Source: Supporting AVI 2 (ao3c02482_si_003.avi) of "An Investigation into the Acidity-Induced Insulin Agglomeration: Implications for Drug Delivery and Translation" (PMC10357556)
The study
The authors dissolve recombinant human insulin in a pH 3 solution (0.125, 0.25 or 0.5 mg/mL), incubate it at 37 °C for 2 to 72 h, and examine the suspensions with electron microscopy, particle tracking, zeta potential, circular dichroism and fluorescence lifetime imaging.

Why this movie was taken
It is the instrument recording for a zeta potential measurement (surface charge of suspended particles, generally read from their drift in an electric field). The sample is unlabelled insulin, 0.5 mg/mL, after 2 h at 37 °C, in a ZetaView PMX 110 chamber at 25 °C. There are no cells and no dye; bright spots on black should be light scattered by particles. Single panel, 640 by 480 pixels. Stated camera rate 30 frames/s. No clock or scale bar; spot size is not a direct measure of particle size. Field timing and direction are not given.

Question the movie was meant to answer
How do the suspended particles move during the measurement, and what does this say about their surface charge?

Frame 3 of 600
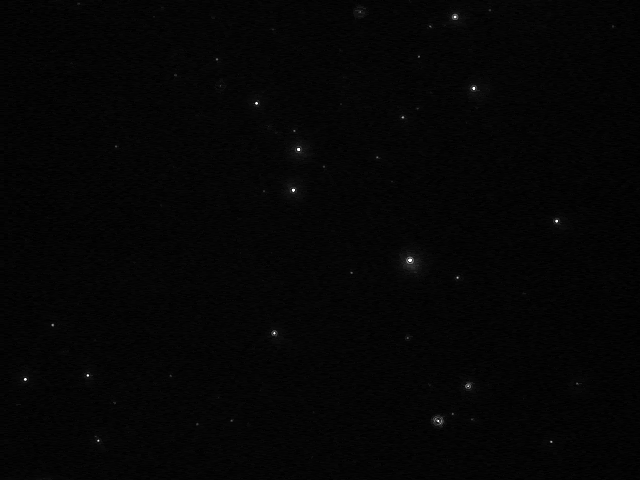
The insulin here is a small protein of about 5.8 kDa, held at pH 3, well below its isoelectric point (about 5.3). Its carboxylates are largely protonated while its basic groups stay charged, so each molecule should carry net positive charge. In other work, acid also shifts insulin from hexamers toward monomers and dimers, which repel one another yet can partly unfold and assemble into oligomers and amyloid fibrils. Molecules that small scatter too little to be seen, so each point of light is probably an aggregate, though dust or other contaminants cannot be excluded.

The measurement will apply an electric field. Charged particles should migrate, with Brownian jitter on top, while charge on the chamber walls can drive fluid flow that carries every particle along.

At this moment the suspension is sparse and dispersed: roughly a dozen bright scatterers and a few dozen faint ones lie well apart, with no visible network or large clump. Their wide range of brightness suggests mixed sizes, since scattering rises steeply with size, but depth and illumination also matter, and the ringed spots are probably out of focus. The spacing is compatible with repulsion, but low concentration alone would explain it. One frame cannot reveal drift or the sign of charge.

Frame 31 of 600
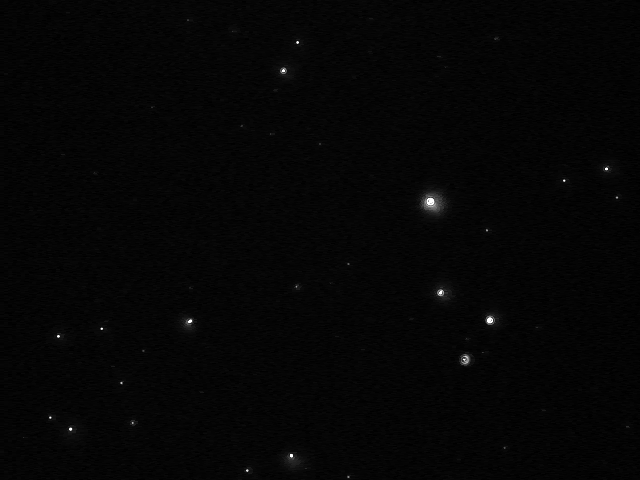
The suspension moves as one body, but its two directions of motion behave differently. The aggregates rise steadily, while their rightward motion comes in pulses: they shift right over frames 5–10, 15–20 and 25–30 and stand almost still sideways in between. Residual flow or convection alone should be smooth in both directions, so the pulses are probably the measuring field switching on and off, or reversing against a steady sideways drift. They could be electrophoresis, flow along the charged chamber walls, or both; with the electrode polarity unknown, the charge sign remains unreadable.

Between frames 30 and 31 the constellation, including the brightest scatterer and its ringed neighbours, jumps up and right, about five times as far in each direction as it crept over the preceding 29 frames. That shared ratio suggests the same motion went on through unrecorded time. Individual deviations are no larger than Brownian motion would give.

The flickering brightness probably reflects tumbling or depth changes, not growth, and no aggregates visibly fuse.

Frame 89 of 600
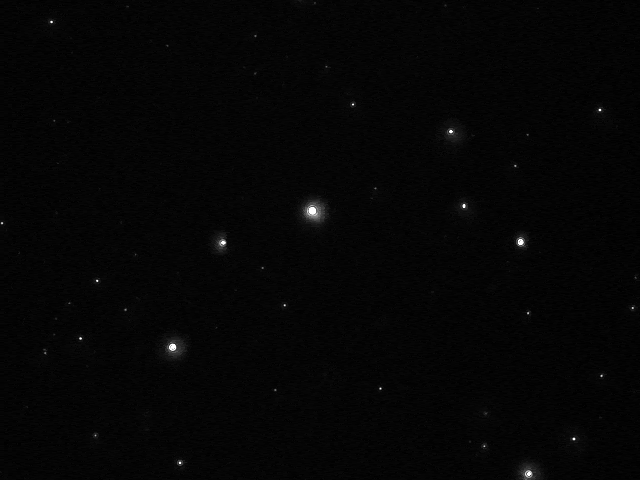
The aggregates keep both motions, a steady rise and rightward pulses of about five frames separated by equal pauses, so the pulsing belongs to the measurement rather than to a passing disturbance. From frames 31 to 60 they keep their pattern; their rates differ, but no more than Brownian motion predicts. Between frames 60 and 61 they step up and right, again about five times their creep over one cycle in each direction. Motion continuing through unrecorded time fits this better than a refocus or a single burst of field. Brightness is reshuffled across the step: the former brightest scatterer dims, and a neighbour that was brightening earlier becomes the brightest. Slow creep then resumes at the same pace.

One aggregate fades out and returns nearly in place within the calm phase, probably by tumbling if irregular, or by crossing the illuminated layer. The particles stay separate, with no visible fusion. Without a known field direction, the charge sign is still unreadable.

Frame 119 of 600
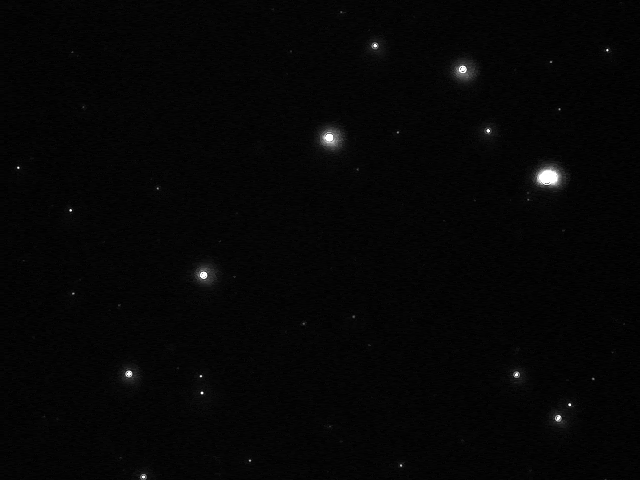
The aggregates are carried upward by bulk flow of the liquid and nudged rightward by the pulses. Another shared step comes between frames 90 and 91, and this time most bright particles keep their constellation, displaced upward and slightly right, about five times their creep per cycle. They then rise steadily and move right in further five-frame pulses. Bright and faint particles keep similar pace, which argues against settling or floating, whose speed depends strongly on size. Similar pulsed motion for both is expected of wall-driven flow and equally of electrophoresis at similar zeta potential, so it cannot separate them.

The preserved pattern and matching direction again suggest a gap in recording. Steps have come every 30 frames, hinting at an instrument cycle. The pulses probably mark the field, but not its polarity, so the charge sign stays unreadable.

One aggregate at the right brightens sharply by frame 109, then looks lobed and later elongated; another at the left dims and recovers. This probably reflects irregular aggregates tumbling or changing depth, although saturation blurs the true shape. No fusion is visible.

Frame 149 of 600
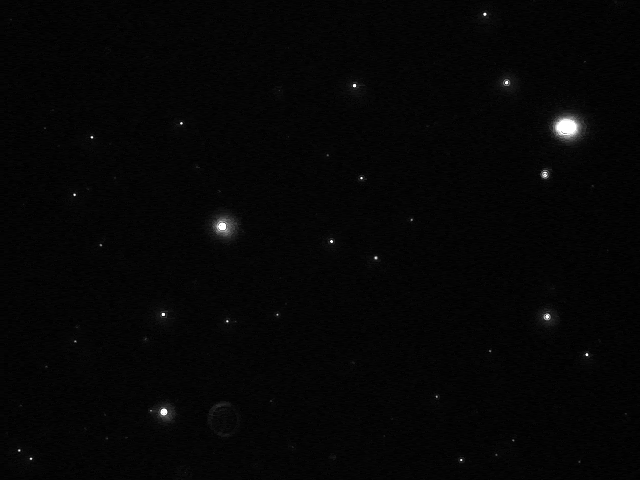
The aggregates repeat the same cycle, one shared step then slow creep, which strengthens the view that the same motions continue while recording pauses. Between frames 120 and 121 most bright particles keep their constellation and jump up and slightly right, about five times as far as they then creep by frame 149. The creep again has two parts: an even rise, as bulk flow would give, and rightward motion confined to five-frame pulses, as a switched or alternating field would give. Without knowing which electrode lies where, or how much the walls drive the liquid, the charge sign stays unreadable.

The brightest aggregate swells, changes outline and shrinks again within the calm phase, too reversibly for growth; tumbling or depth change is likelier. In a close pair at lower left, one member dims but remains visible beside its partner, so they have not fused. The faint broad ring nearby is probably an out-of-focus particle, not a vesicle.

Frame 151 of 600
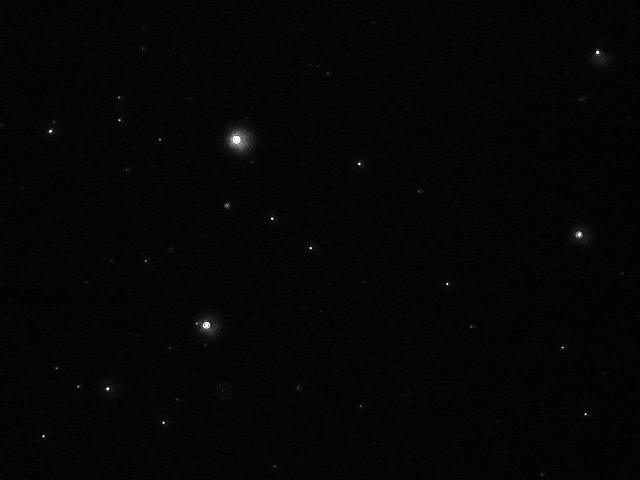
The aggregates make the next shared step on the usual rhythm, but a longer one. From frames 149 to 150 they barely move, then by frame 151 most matchable particles lie up and right by about eight times their creep per cycle, against about five times in earlier steps. Both directions lengthen together, so the unrecorded pause was probably longer this time, rather than the liquid surging.

Upward displacement is broadly similar for the two large bright aggregates on the left and the ringed one at right, but rightward shifts differ by up to about threefold. Brownian wandering over so long a gap would scatter them about this much, so the spread cannot be read as a charge difference. A faint companion stays beside the lower bright aggregate, suggesting they travel together, perhaps at one depth or loosely attached.

The brightest aggregate swells and looks lobed at frame 150; its likely match afterward is far dimmer, which again favours tumbling or depth change over growth. The charge sign remains unreadable.

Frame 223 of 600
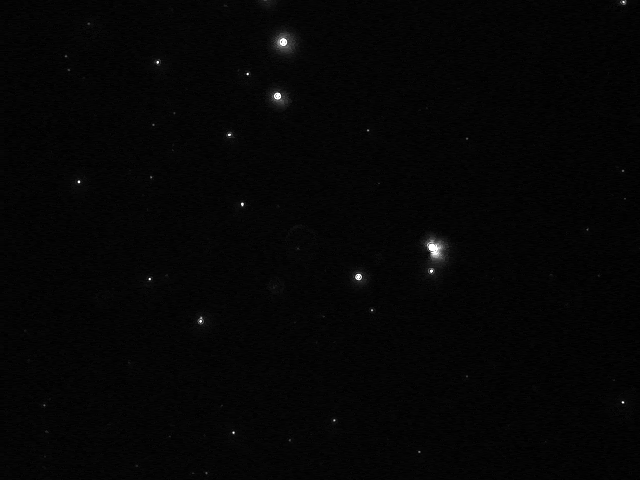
The liquid still carries the aggregates upward, with the same pulsed rightward motion, through two more shared steps, between frames 180 and 181 and between 210 and 211. A faint ringed particle can be followed through both, so the suspension shifts but is not replaced. The steps are back to about five times the creep per cycle.

In each step, particles on the right side tend to shift slightly farther rightward, but the tendency is weak and the scatter is what Brownian motion would leave over the gap. Neither a flow gradient nor differences in charge is needed. Bright and faint particles still move alike. The pulses probably mark the field, yet their polarity is unknown, so the sign of the zeta potential stays unreadable.

The lower bright aggregate and its companion, which I suggested might be attached, move steadily apart, so they are probably separate. They briefly swap brightness, and the larger one has almost vanished by frame 223, probably by leaving the illuminated or focal layer. A small double-lobed aggregate becomes the brightest; it was already there, so tumbling or depth change explains this better than growth or fusion.

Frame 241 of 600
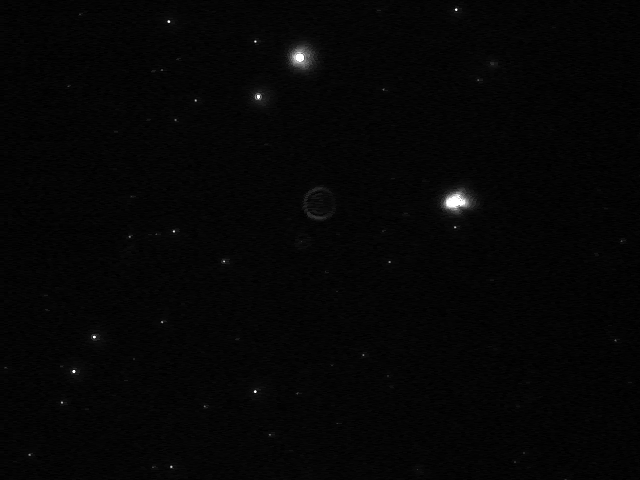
The liquid again carries the aggregates together: a slow rise with rightward pulses up to frame 240, then one shared step by frame 241, on the expected rhythm. The lobed aggregate, its faint companion, the ringed particles and small points near the bottom all shift up and right by broadly similar amounts. The pulses probably show the field acting, but with its polarity unknown the charge sign stays unreadable.

The ringed particle keeps nearly the same diameter across the step. A defocused ring should change size with depth, so this argues against a refocus and favours continued motion during unrecorded time. Its lit arc changes from a faint outline to a crescent, then a fuller ring, probably as an irregular particle turns and scatters light in different directions.

The lobed aggregate swells, shrinks to a cross-like outline and swells again within a few frames, which is too reversible for growth. Tumbling is likelier.

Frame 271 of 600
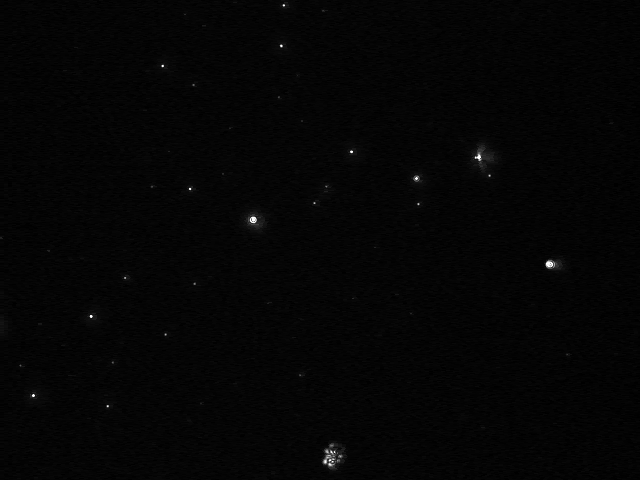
The liquid keeps carrying the aggregates slowly upward, with rightward pulses, until frame 270, then another shared step appears by frame 271, on the established rhythm. Several matchable particles, including the lobed aggregate and its faint companion, again lie up and right, by amounts that differ no more than Brownian wandering would allow. The pulses still give no polarity, so the charge sign is unreadable.

This time the visible population also changes. The large ringed particle is gone, with a compact point roughly where the step would have carried it, and a faint point at mid-left probably became the bright ringed one. A depth change during the gap could explain both, so my case against refocusing at the steps is weaker here, although tumbling and replacement remain possible.

A speckled body now lies near the bottom. It probably rode in from below, already formed. Its grainy pattern suggests a rough, multi-part aggregate whose scattered waves interfere, so the grains need not be separate particles. Before the step, the bright upper aggregate repeatedly dims and recovers almost in place, favouring tumbling over growth.

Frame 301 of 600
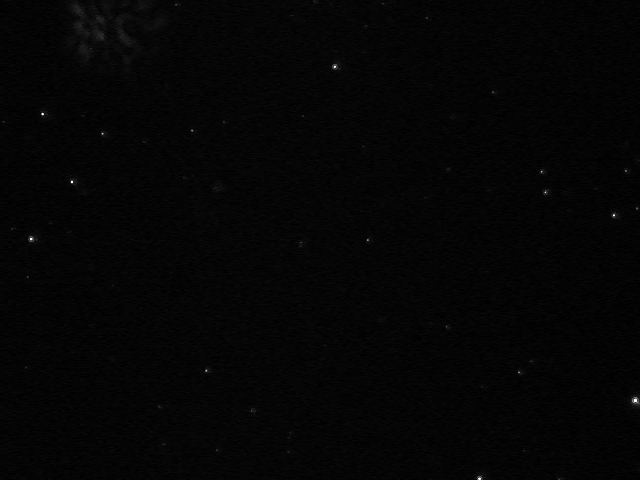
The liquid carries most aggregates slowly upward, now somewhat less fast, with the usual rightward pulses, and between frames 300 and 301 the suspension in view is replaced rather than shifted. The brightest ringed particle on the left lags, dipping slightly before rising; Brownian motion is enough to explain this. A faint point below another ringed particle wanders sideways and away from it, as a small, unattached particle would.

By frame 301 no shared shift matches the old constellation better than chance, unlike earlier steps. Coming halfway through the recording, this suggests that the instrument moved to another position or depth, or that fresh sample entered; rapid dissolution is very unlikely. A dim, broad speckled patch at upper left is probably a rough aggregate far out of focus, not necessarily the earlier speckled body.

Beforehand, the lobed aggregate and the bright one at right reversibly change outline, favouring tumbling. The pulses probably mark the field, but without its polarity the charge sign stays unreadable.

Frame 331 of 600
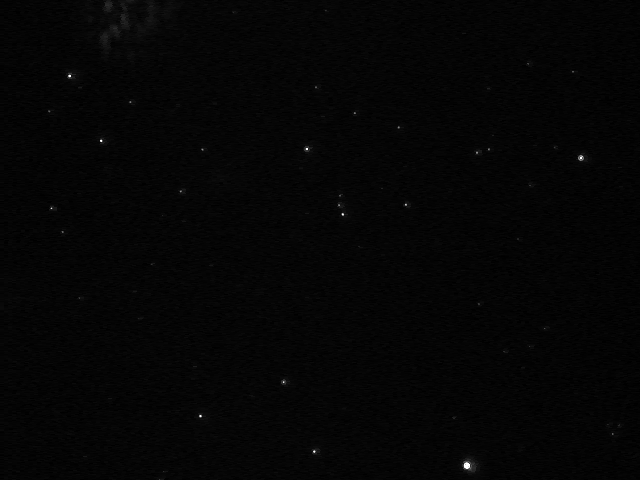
The newly viewed aggregates separate the two motions. Their rise has slowed to about half of its usual earlier pace, while the rightward pulses keep the same size and timing. The rise is therefore probably background flow that depends on place, and the pulses probably come from the measuring field. The slower rise makes individual wandering stand out: some low aggregates rise, several central ones move mostly rightward, one goes left and others barely move, all within Brownian spread. By frame 331 most matchable particles step up and right, again about five times their creep, now in this flatter direction. The upper brightest has no clear counterpart.

Flow along charged walls can vary or reverse with depth. Unchanged pulses could mean that such flow contributes little, or that the view moved sideways or to an equivalent depth. The charge sign stays unreadable.

The speckled body steps with its neighbours, so it is probably suspended rather than stuck to a wall. Its grains rearrange beforehand, fitting a rough aggregate that turns. The large scatterer at right swells, then shrinks, again too reversibly for growth.

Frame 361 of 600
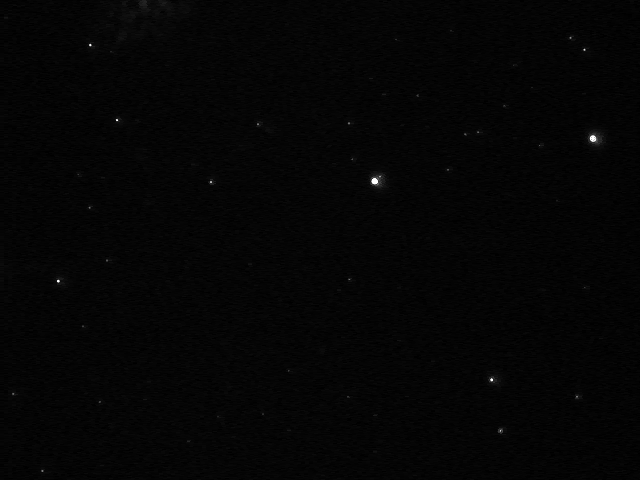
The liquid still carries the aggregates slowly upward, with rightward pulses as before, until frame 360. The expected shared step then appears by frame 361: two bright aggregates at upper left, the large one at right and the speckled body all lie farther up and right, with somewhat unequal shifts of the size Brownian motion would leave. Continued motion during unrecorded time fits best. The pulses probably mark the field but not its polarity, so the charge sign stays unreadable.

Two faint particles near the upper right move apart before the step, as unattached particles would in Brownian motion; one pair cannot demonstrate charge repulsion.

Three aggregates lined up near the centre stay distinct through frame 356. Afterward, one much brighter scatterer with a faint companion lies roughly where the step could have carried them. Fusion is possible but unseen; a member tumbling or changing depth, or a new arrival, is likelier. Several lower particles lack clear counterparts, so some turnover or depth change probably accompanied the step.

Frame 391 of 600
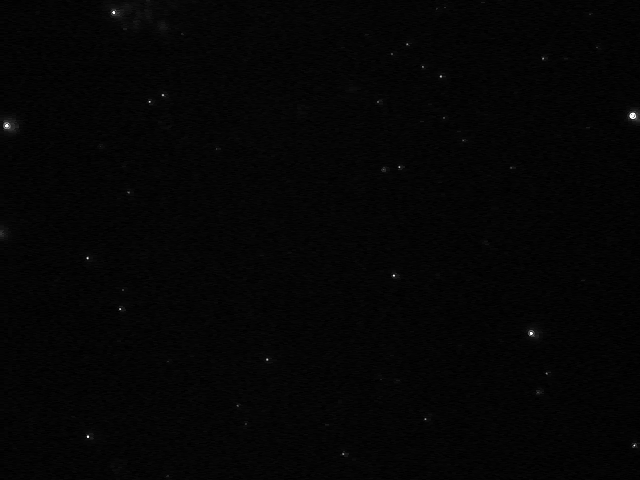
The liquid still carries the aggregates along, with the same slow rise and rightward pulses on average, while individuals wander. Until at least frame 386 the two low on the right rise, one at mid-left moves mainly rightward, and the brightest central one drifts slightly left and hardly rises, finally dipping. Brownian motion on the shared drift is enough for these differences, and settling need not be invoked; the large scatterer at right does not sink either.

By frame 391 the expected shared step appears. The low pair and the large scatterer at right shift up and right, with the latter moving more sideways. Continued motion during unrecorded time still fits; with the field's polarity unknown, charge stays unreadable.

The central aggregate's faint companion swings from above it to beside it yet remains distinct, which weakens the possibility of fusion I raised. Afterward only a dim ringed particle and a small point lie near their expected place, so the bright one probably tumbled or left the visible layer.

The speckled body shows no clear shared shift; its changing grains hide its true motion.

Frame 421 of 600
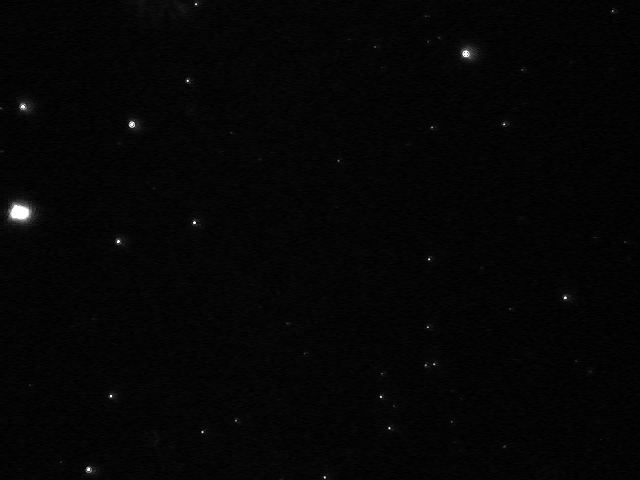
The liquid carries the aggregates only a short way until frame 420, in the same slow rise and rightward pulses. The large scatterer at right and a low central one rise slightly, while the middle one holds its height and edges rightward, differences Brownian motion would give. By frame 421 the expected shared step carries most matchable particles up and right, about five times as far. The faint ring near the bottom and probably the speckled body go with them. Motion during unrecorded time still fits; the pulses probably mark the field without showing its polarity, so the charge stays unreadable.

The saturated scatterer at left is probably the aggregate that was partly cut off at the left edge before the step. Since it brightened beforehand, it probably moved fully into view while also turning or changing depth, rather than forming suddenly; its glare does not measure its size.

The upper aggregate flares by frame 416, while the scatterer at the right edge dims, with no particle seen joining or leaving either one. A close pair at upper left drifts apart, so its members are unattached.

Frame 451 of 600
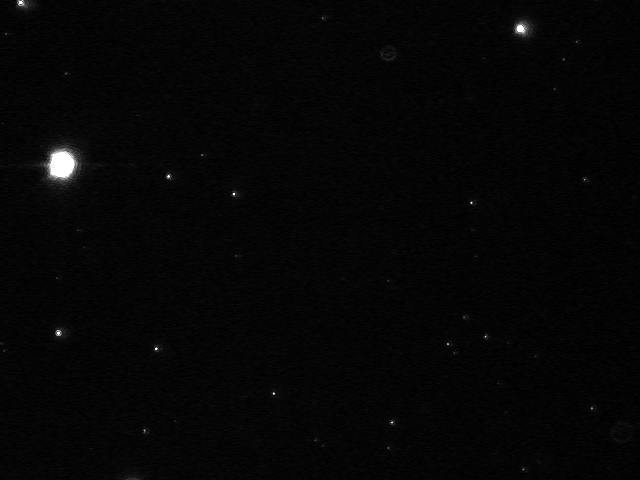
The liquid still carries the aggregates in a slow rise with rightward pulses. Until at least frame 446, one at upper left rises, its ringed neighbour mostly edges rightward, and one farther down moves up and slightly right, as drift plus Brownian motion would give. By frame 451 the expected shared step carries most matchable aggregates up and right, this time about seven to eight times their creep per cycle. As at frame 151, the unrecorded pause was probably longer. The saturated scatterer moves about as far as a much fainter point well below it, which again favours shared transport over size-dependent settling. Two small aggregates beside it rise by different amounts, within what Brownian wandering over a long gap allows; charge remains unreadable.

The saturated scatterer, already fully in view, shrinks around frame 441, then swells to its broadest. Edge entry cannot explain this, so turning or a depth change is likelier than growth; its glare exaggerates its size. The ringed neighbour has only a much dimmer counterpart after the step and probably turned or moved toward the edge of the visible layer, while a bright ringed particle at lower left has no clear predecessor. Some turnover therefore accompanies the step.

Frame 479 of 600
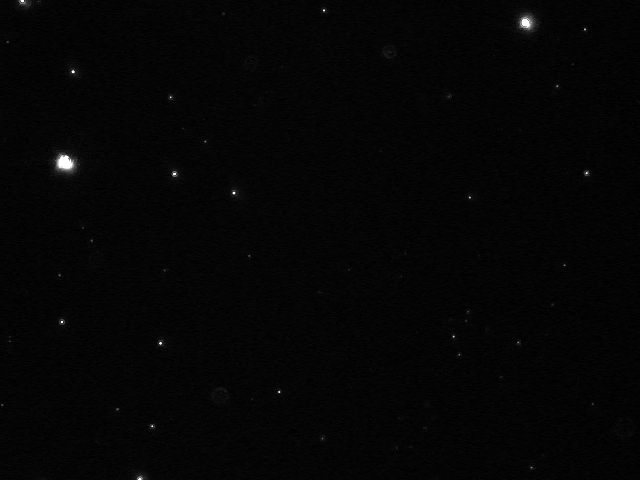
The liquid carries the aggregates slowly, rising steadily and moving right in pulses, with no step, as expected if the next is due just after frame 479. Their net travel differs: the ringed particle at lower left rises farthest, while one near the left-centre hardly moves and the saturated scatterer edges up and right. The spread across the field is no wider than Brownian motion predicts, and particles that run ahead in the first half of a cycle generally do not stay ahead in the second, so differences in mobility or settling are not needed. The charge sign stays unreadable without the field's polarity.

The saturated scatterer shrinks and swells repeatedly, looking notched when small at frames 470 and 479. This back-and-forth favours tumbling of an irregular aggregate over steady depth change, and rules against growth. A small double-lobed scatterer shows beside it at frames 470 and 474, then is gone; it probably turned briefly toward the camera or crossed the visible layer, and no fragment is seen detaching.

Other particles brighten at upper left, and a faint ring appears lower down, so particles probably also exchange with the visible layer between steps.

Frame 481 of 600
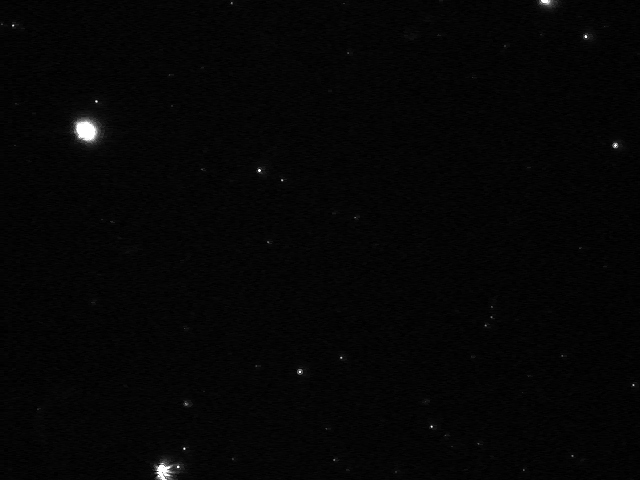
The aggregates' ongoing motion again shows up as one shared step. They hardly move from frame 479 to 480, then most that can be matched lie up and right by frame 481, on the expected rhythm and again about five times their creep per cycle. Carriage through unrecorded time still fits best. The saturated scatterer rises at least as far as fainter neighbours, which argues against settling. Shifts differ between particles, but only as much as Brownian motion would scatter them, so no difference in mobility can be read, and without the field's polarity the charge sign stays unreadable.

The saturated scatterer narrows to a lobed outline at frame 480, then is broad and round, again suggesting tumbling or a depth change rather than growth. Several ringed particles on the left dim or lack counterparts, so the visible layer probably turns over too.

A spiky scatterer now appears at the bottom, possibly the one previously cut off there. Insulin can form radial fibril clusters (spherulites) in other work [PMC9392779], but these spikes could equally be interference or glare from a rough aggregate.

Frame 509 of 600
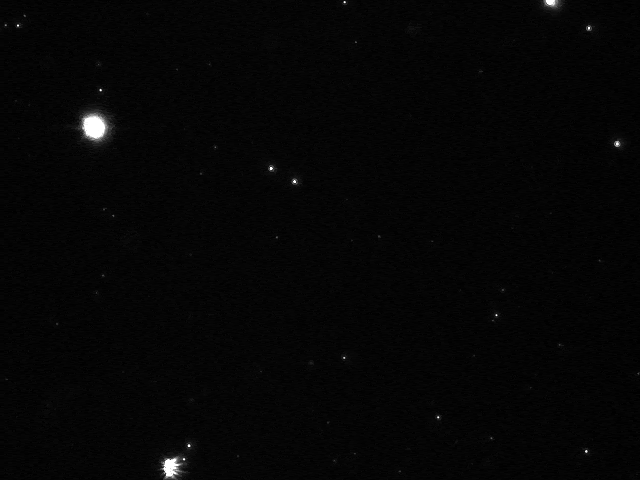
The liquid still carries the aggregates slowly, with rightward pulses and no step by frame 509, as expected if the next is due just afterward. Individual paths differ: the central pair moves almost purely right, while a point above the saturated scatterer mainly rises. The average over the field is unchanged and the spread is Brownian, so these paths do not show flow layers or unequal mobility, and the charge sign stays unreadable.

The saturated scatterer shrinks, becomes clearly two-lobed at frame 495, then round and large again. This fits an irregular, perhaps two-part aggregate turning; no joining or splitting is visible. One member of the central pair brightens and gains a ring, while a ringed particle at lower centre fades, so particles probably keep shifting through the visible layer. Three aligned points at right spread apart, so they are probably unattached.

The spiky scatterer keeps its spikes while the saturated one looks smooth. General lens glare is therefore less likely, but a spherulite is unproven: interference from a rough aggregate could still produce them.

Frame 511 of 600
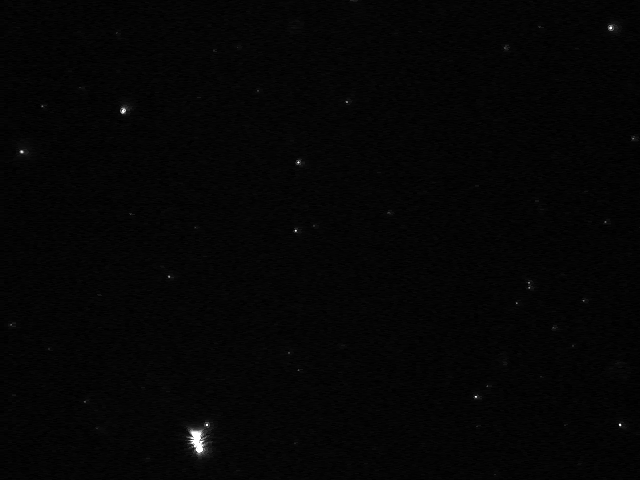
The aggregates again make one shared step. They barely move through frame 510, then by frame 511 the spiky scatterer, its close companion and several points at lower right lie up and right, on the usual rhythm. Motion through unrecorded time still fits. Matches near the upper right suggest mostly sideways shifts, but few particles can be paired there and Brownian wandering over the gap is large, so this need not mean that flow varies with depth. The charge sign stays unreadable.

The saturated scatterer shrinks in place by frame 510. Its likely match after the step is a small ringed particle, so it probably turned or left the best-lit layer; dissolution that fast is unlikely. Only one of the central pair has a plausible counterpart, indicating some turnover.

The spiky scatterer, now fully in view, looks elongated and lobed, with spines along both sides. This does not suit an evenly radial spherulite, though in other work human insulin spherulites also grow unevenly, with two-sided forms [PMC9392779]. An irregular, rough aggregate, with interference contributing to the spines, explains it as well.

